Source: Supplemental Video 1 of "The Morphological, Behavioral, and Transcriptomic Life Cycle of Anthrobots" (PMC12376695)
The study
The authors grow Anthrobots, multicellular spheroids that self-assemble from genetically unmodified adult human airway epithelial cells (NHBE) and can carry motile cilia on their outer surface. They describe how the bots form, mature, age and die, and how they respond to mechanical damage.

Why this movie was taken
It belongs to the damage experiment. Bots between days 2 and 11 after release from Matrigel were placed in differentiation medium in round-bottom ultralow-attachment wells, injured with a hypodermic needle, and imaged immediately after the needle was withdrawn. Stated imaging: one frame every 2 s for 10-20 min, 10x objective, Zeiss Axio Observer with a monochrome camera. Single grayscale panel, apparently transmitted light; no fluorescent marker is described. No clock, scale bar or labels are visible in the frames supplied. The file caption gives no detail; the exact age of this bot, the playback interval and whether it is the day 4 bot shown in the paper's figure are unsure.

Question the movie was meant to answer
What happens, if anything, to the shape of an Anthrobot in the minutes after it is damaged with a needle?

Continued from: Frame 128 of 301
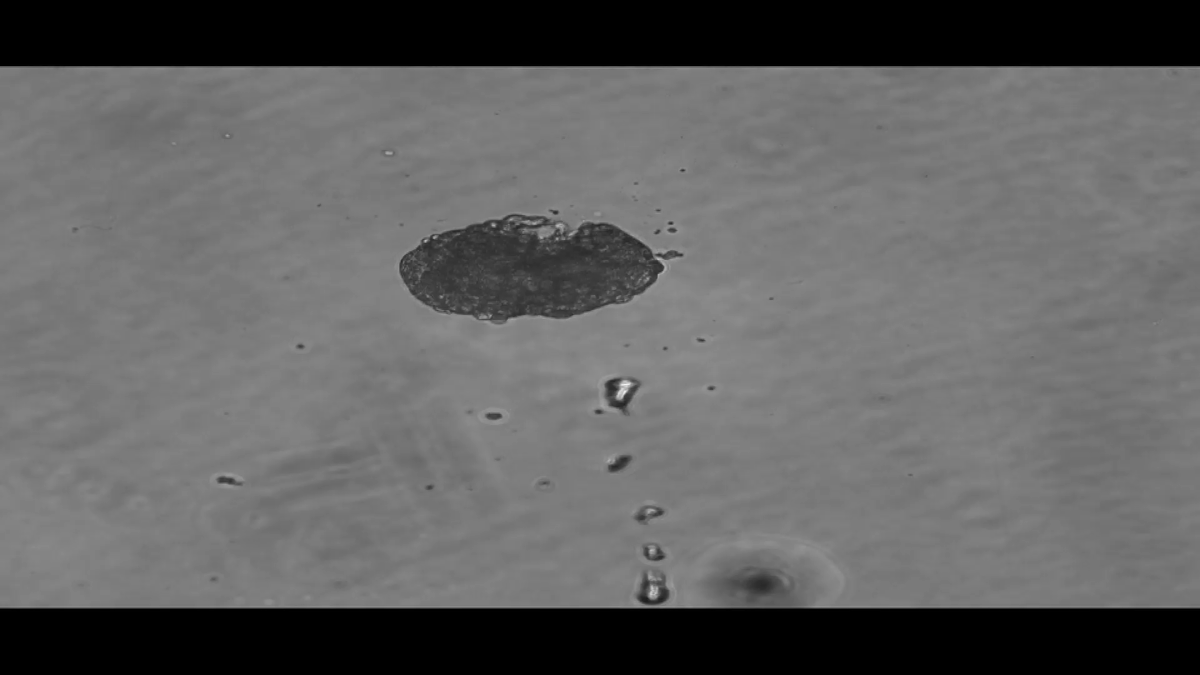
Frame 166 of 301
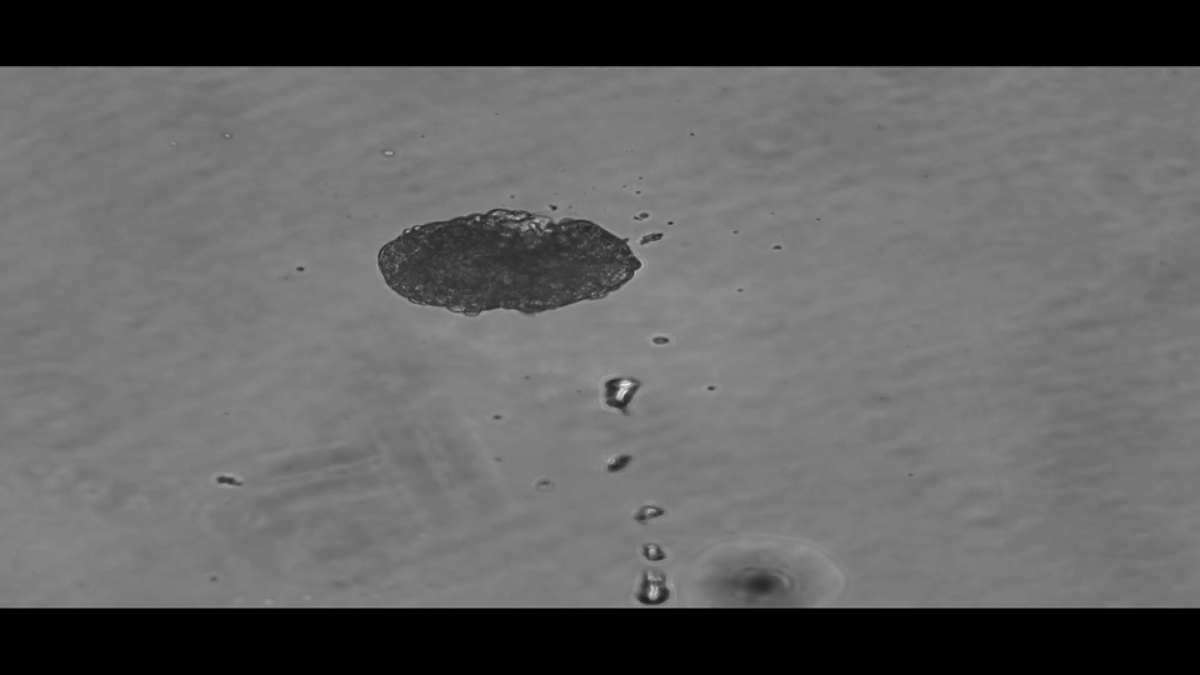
The Anthrobot keeps closing its wound, more slowly than before. Over about 76 s (at one 2 s acquisition per frame), the lips come about 3% closer, rounded cells fill part of the translucent pocket, and a dark rounded cell comes to lie across the notch beside the opposite lip, leaving a dip in a nearly continuous margin. Body length barely changes, so closure remains local. Contraction of the wound edge, with torn cells settling beneath the loose strand, would explain this gradual filling. Overlap of that cell in projection could make the margin look more joined than it is, and the pale, loosely packed patch shows the wall is not yet rebuilt.

The bot keeps travelling the same way, more slowly, by about a tenth of its length, and it swings back by about 3°, its trailing end moving away from the wound side. Particles along its intact side stream the opposite way, but one ahead of it moves crosswise, so the flow is not uniform and ciliary thrust remains unproven. The thin piece at the trailing end now stands clear of the tissue yet still follows, perhaps held by mucus or the wake.

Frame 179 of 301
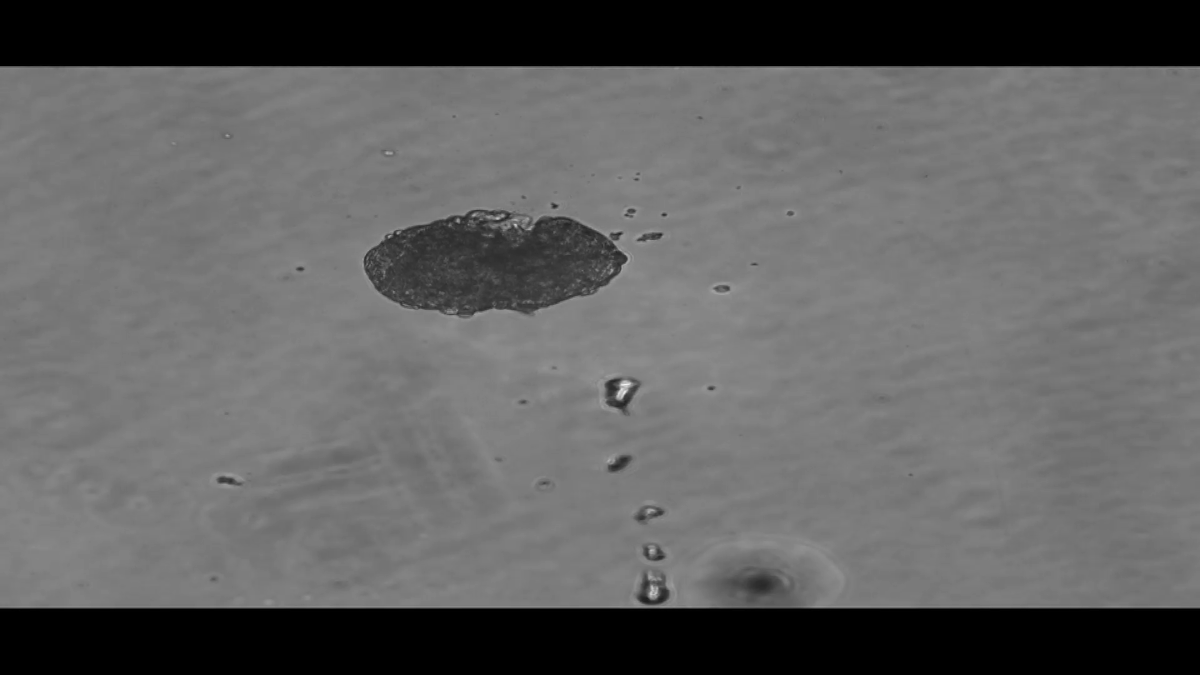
The bot is not sealing further at its margin. Over about 26 s (at one 2 s acquisition per frame), the dark rounded cell that lay across the notch disappears from view and a narrow cleft returns between the pale, loosely packed cells and the opposite lip, which now forms a distinct shoulder. That cell had therefore probably not readhered firmly. The lobes themselves do not spring apart; their spacing even falls slightly, so this is a local change in the loose cells, not a reopening of the whole wound. The body also turns by about 5°, its trailing end swinging back toward the wound side, and a slight roll with that turn could have exposed the cleft. Otherwise the lip may be rounding up under its own cortical tension.

The bot keeps travelling steadily by about a twentieth of its length, while several free particles drift obliquely backward. The dark bump stays on its trailing tip, but the thin piece beside it barely moves and is being left behind, so it is better read as detached debris. A second dark piece emerges from the margin beside the tip and comes away, either shed by the tissue or uncovered as it slides off. Ciliary thrust remains plausible but unproven.

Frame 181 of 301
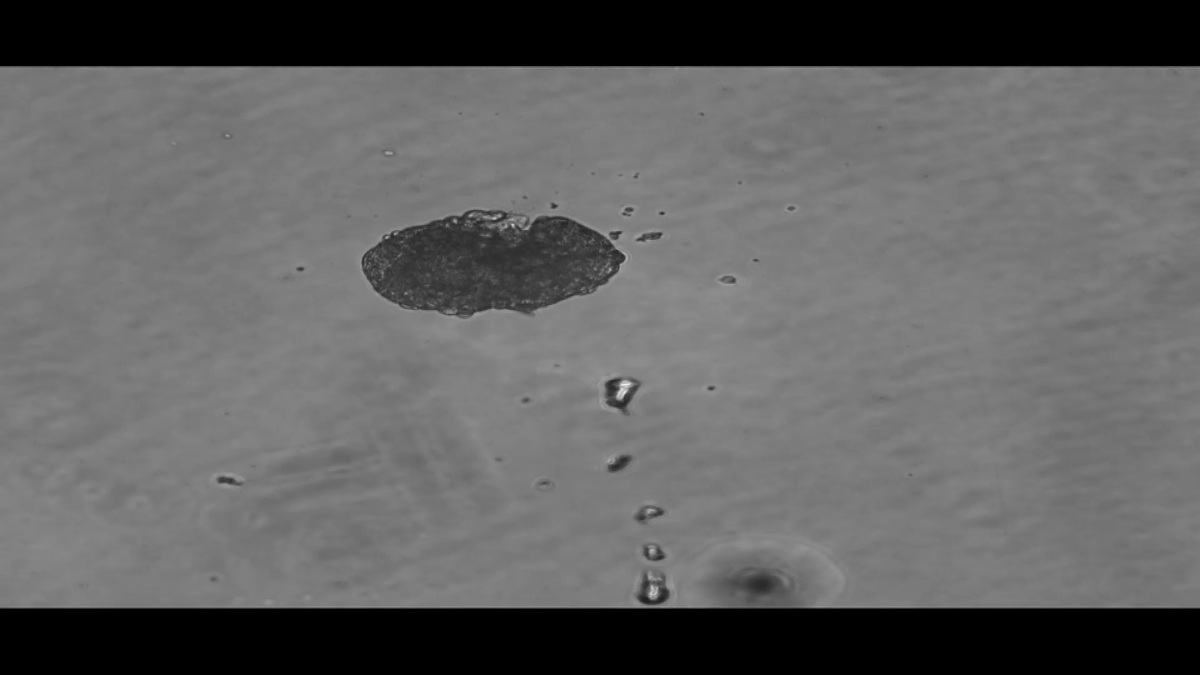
The bot keeps creeping forward without visibly changing its wound over these roughly 4 s (at one 2 s acquisition per frame). The pale loose cells, the rounded shoulder and the narrow cleft between them shift together by about a hundredth of body length, close to the recent pace. The cleft's persistence suggests these cells have not firmly readhered to the opposite lip, while the lobes stay coupled well enough to move as one. Any contraction or rounding of the lip is too slow to register here.

The surrounding flow is uneven. A free particle behind the trailing tip moves obliquely away several times faster than the bot advances, a nearby one moves more slowly, and some small pieces outside the wound-side lobe barely move or edge along with the bot. Beating cilia could push fluid backward in such a local wake, but particles at different depths in a passive flow could differ this way too.

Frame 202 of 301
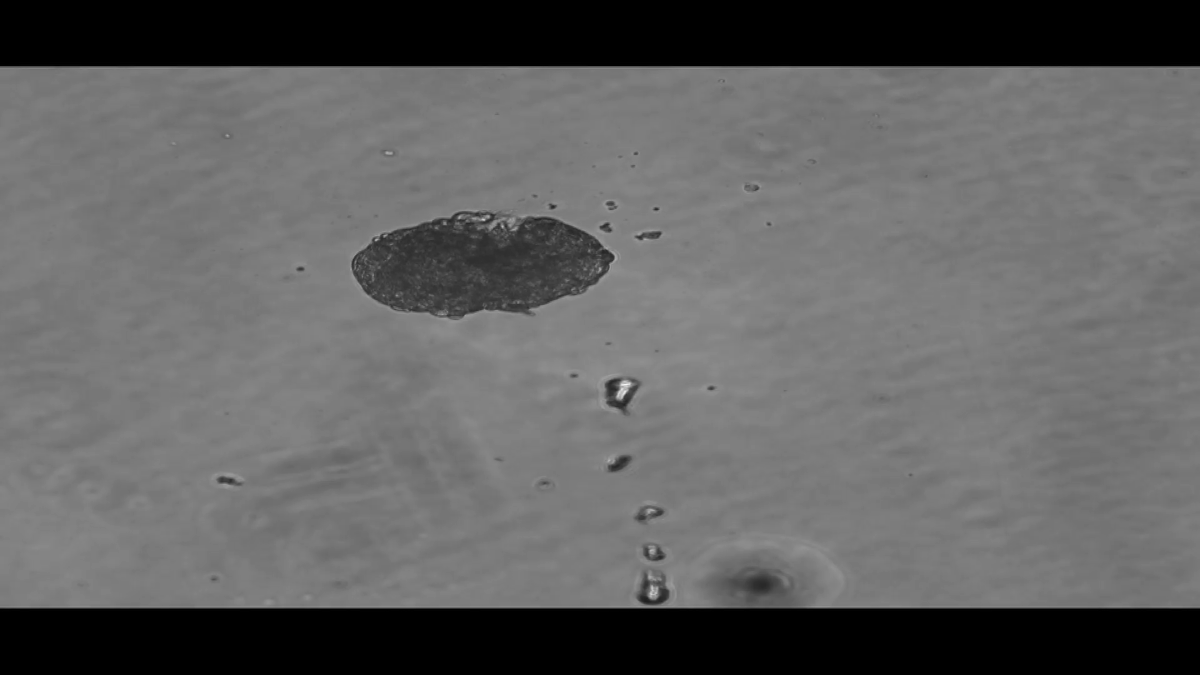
The wounded bot is closing the reopened cleft again. Over about 42 s (at one 2 s acquisition per frame), the cleft fills with pale, loosely packed material, mostly in the second half, while the opposite lip's raised shoulder flattens toward an oval margin. The lips also come about 1% closer, and body length barely changes. Loose cells may be spreading onto the lip as adhesion and cortical tension reduce exposed surface. But a pale wedge also opens deeper beneath the margin, so a slight roll, showing thin tissue in front of the cleft, could explain much of this. I would not yet call it a firm seal.

The bot keeps advancing slowly, by about a twenty-fifth of its length. Particles passing its intact side go backward and bend around the trailing end toward the wound side, as a stream would around an obstacle, while two pieces near the wound-side lobe creep forward, with the bot rather than with the stream. Inflow driven by surviving cilia could draw them, but so could fluid dragged or sheltered by the bot; no particle completes a loop.

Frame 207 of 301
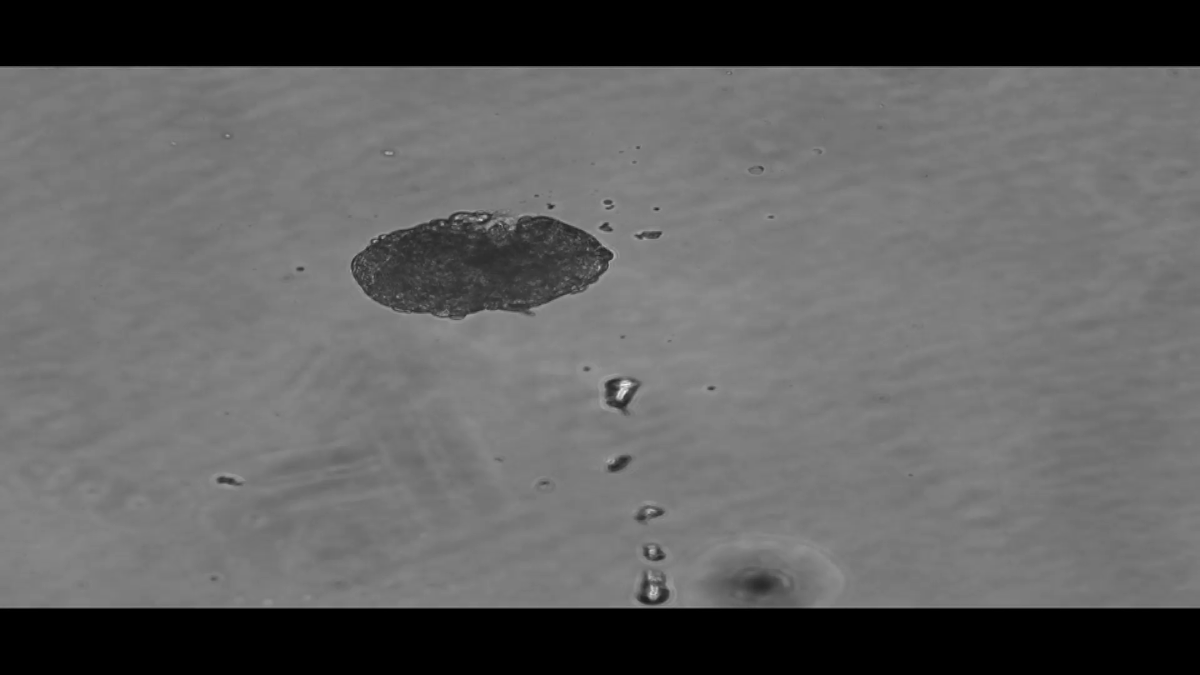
The bot is holding its partly closed shape, with no measurable sealing over these roughly 10 s (at one 2 s acquisition per frame). The pale, loosely packed cells still sit against the opposite lip and the translucent wedge beneath them persists, so this stretch of wall probably remains thin and weakly joined. The lip's outline shifts slightly, but no more than focus flicker or a tiny roll would explain. Body length is unchanged, so adhesion still couples the two lobes while any contraction is too slow to register.

The tissue advances by at most about a hundredth of its length. Flow around it is clearer: particles off the intact side stream steadily backward, those beyond the trailing end move mainly toward the wound side, and pieces beside the wound-side lobe hardly move. This supports a curved current around the trailing end, as uneven ciliary beating could produce, but background circulation would look similar. Some particles stay fixed, probably settled below the flow.

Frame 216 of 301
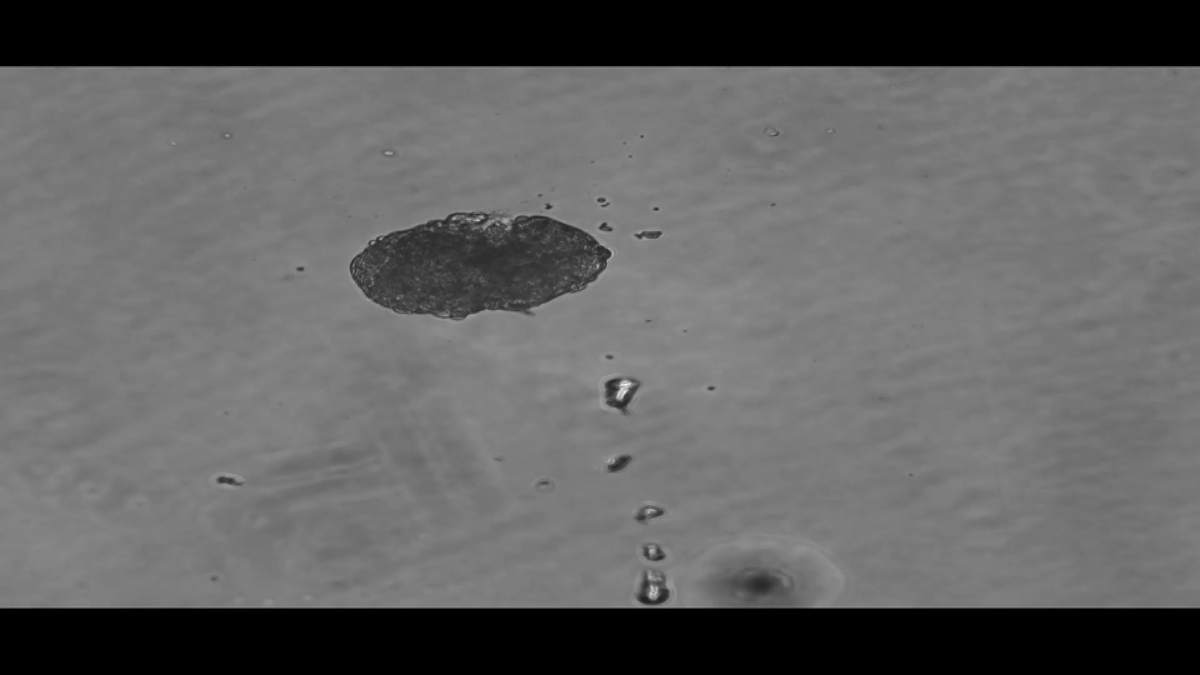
The bot holds its partly closed shape and nearly stalls. Over about 18 s (at one 2 s acquisition per frame), it advances by less than a hundredth of its length and turns by about a degree. The loose cells, the pale patch and the opposite lip keep their spacing, so rapid closure seems to have given way to a plateau. Edge tension may now be balanced by the stiffness of the packed tissue, but slow readhesion inside the patch would not show here.

The medium moves far faster than the bot. Particles off the intact side go backward and curve toward the wound side, while one well beyond the trailing end moves farthest, about a quarter of body length, and blurs, so it probably rides higher in the medium. Cilia-driven flow should usually weaken away from the tissue, so this faster distant motion shifts me back toward background circulation, with slower fluid near the floor. It leaves ciliary thrust possible but weaker as an explanation for the earlier travel.

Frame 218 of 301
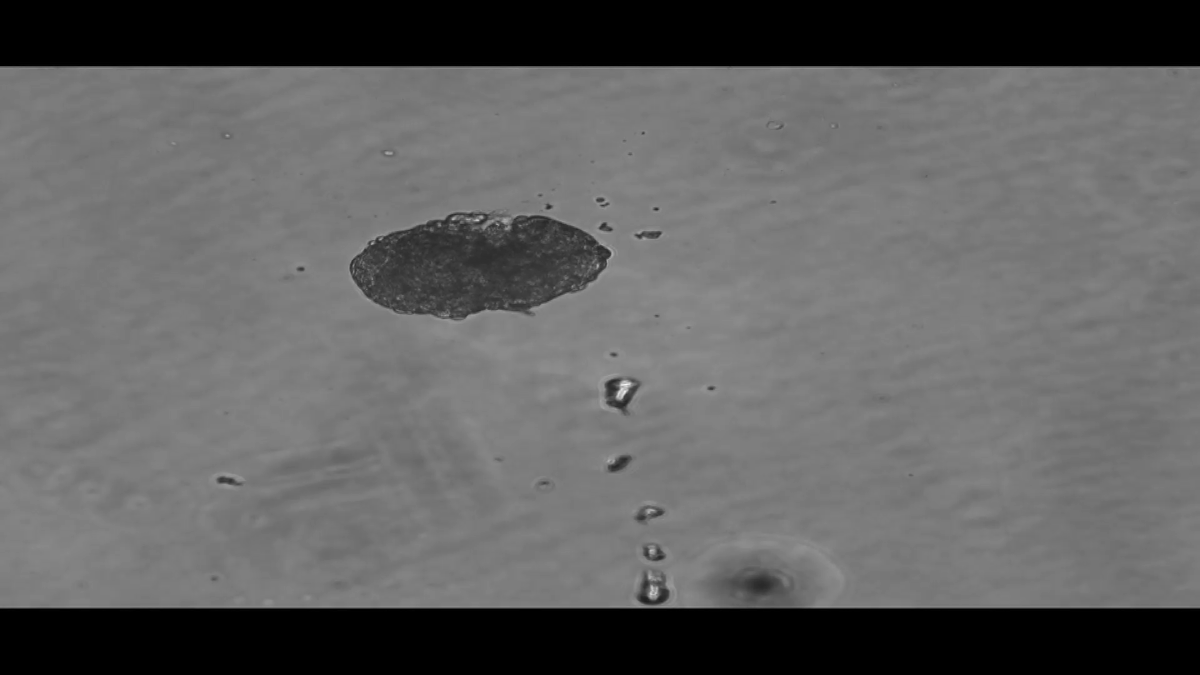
The bot does not measurably change over these roughly 4 s (at one 2 s acquisition per frame). The loose cells, pale patch and opposite lip keep their spacing, and the body neither advances nor turns beyond frame-to-frame jitter. The plateau in closure therefore persists, with adhesion still holding the lobes together, though slow actomyosin contraction or readhesion would not show in so short a time.

The medium keeps moving past the stalled tissue. Free particles drift backward past the bot's intact side and toward the wound side, the fastest by about a twentieth of body length, while the small pieces beside the wound-side lobe stay put. Speed does not rise simply with distance: one of the fastest particles lies nearer the bot than some slower ones. I leaned too heavily on one fast distant particle earlier, because unknown depth could explain such differences. Background circulation remains plausible, but local ciliary pumping is not excluded.

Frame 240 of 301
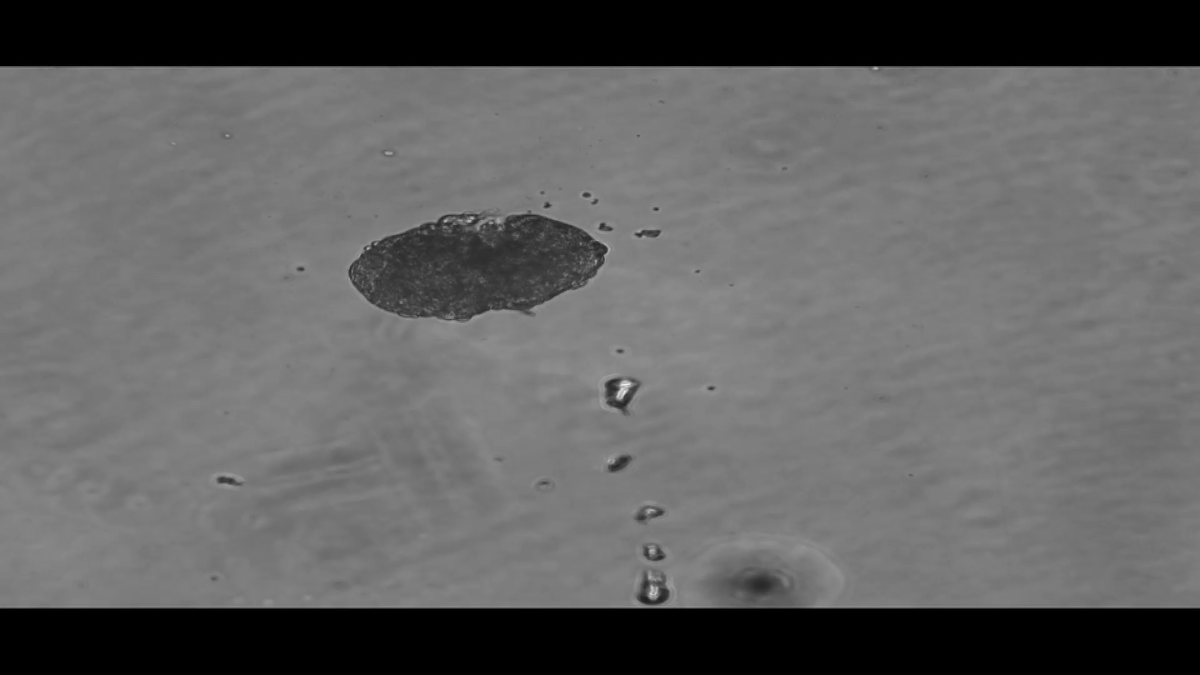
The bot keeps its wound near the plateau but slowly turns in place. Over about 44 s (at one 2 s acquisition per frame), the loose cells, the pale patch and the opposite lip's rounded shoulder nearly keep their spacing. Fine wisps of torn cells or mucus still reach over the patch, and a rounded cell inside it stands out a little more, so a slight roll is likelier than new repair. Adhesion holds the lobes together, but this stretch of wall remains thin and apparently unsealed.

The body turns gradually by four or five degrees, its trailing end swinging toward the wound side, the same way free particles stream past that end. If cilia there were pushing that fluid, their reaction should swing the tail the opposite way, so passive drag fits this turn better, though cilia elsewhere could contribute.

I should qualify my last note: a small pair of particles beside the wound-side lobe does creep toward the bot, while its neighbours stay fixed, so a weak inward current persists there.

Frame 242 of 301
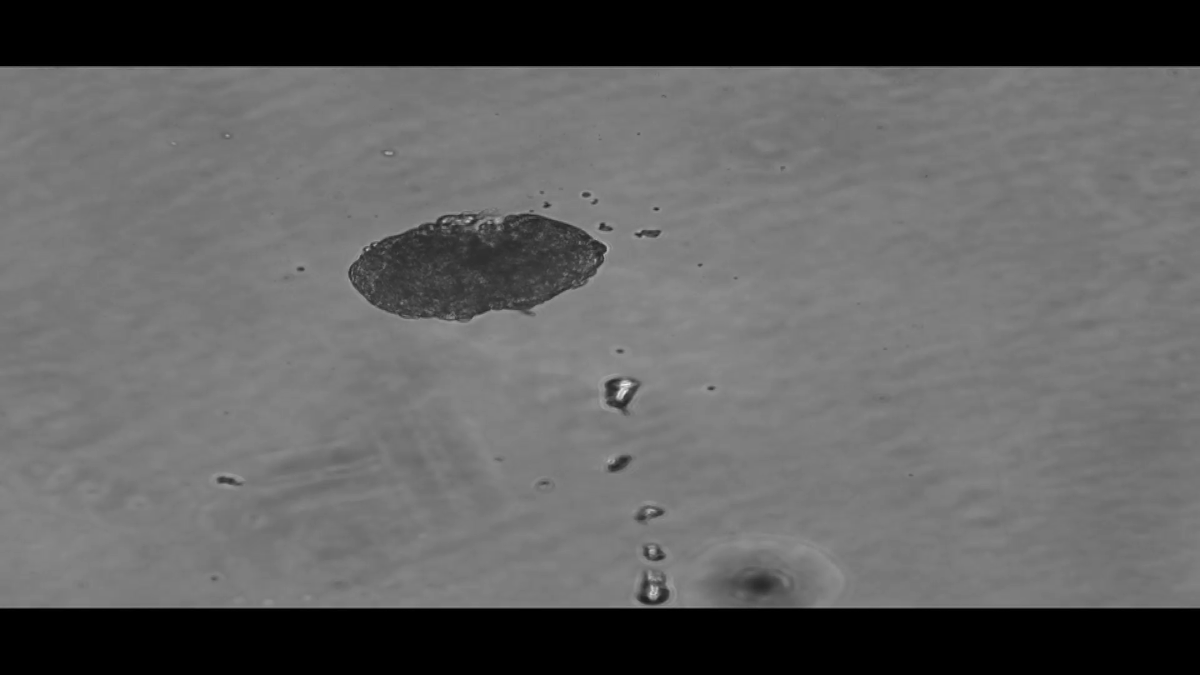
The bot does not measurably change over these roughly 4 s (at one 2 s acquisition per frame). The loose cells, the pale patch and the opposite lip keep their spacing, and any continuation of the last interval's slow turn is under a degree. The plateau therefore persists: adhesion keeps the partly closed body together, while any remaining edge contraction or readhesion is too slow to show in seconds.

The medium still moves around it. Two free particles beyond the trailing tip drift away from the bot and toward the wound side, by about a twentieth of body length, while settled pieces nearby stay fixed. A particle farther out on the wound side may edge back toward the bot, barely beyond jitter. That would fit a weak inward current, but it cannot separate ciliary pumping from background circulation.

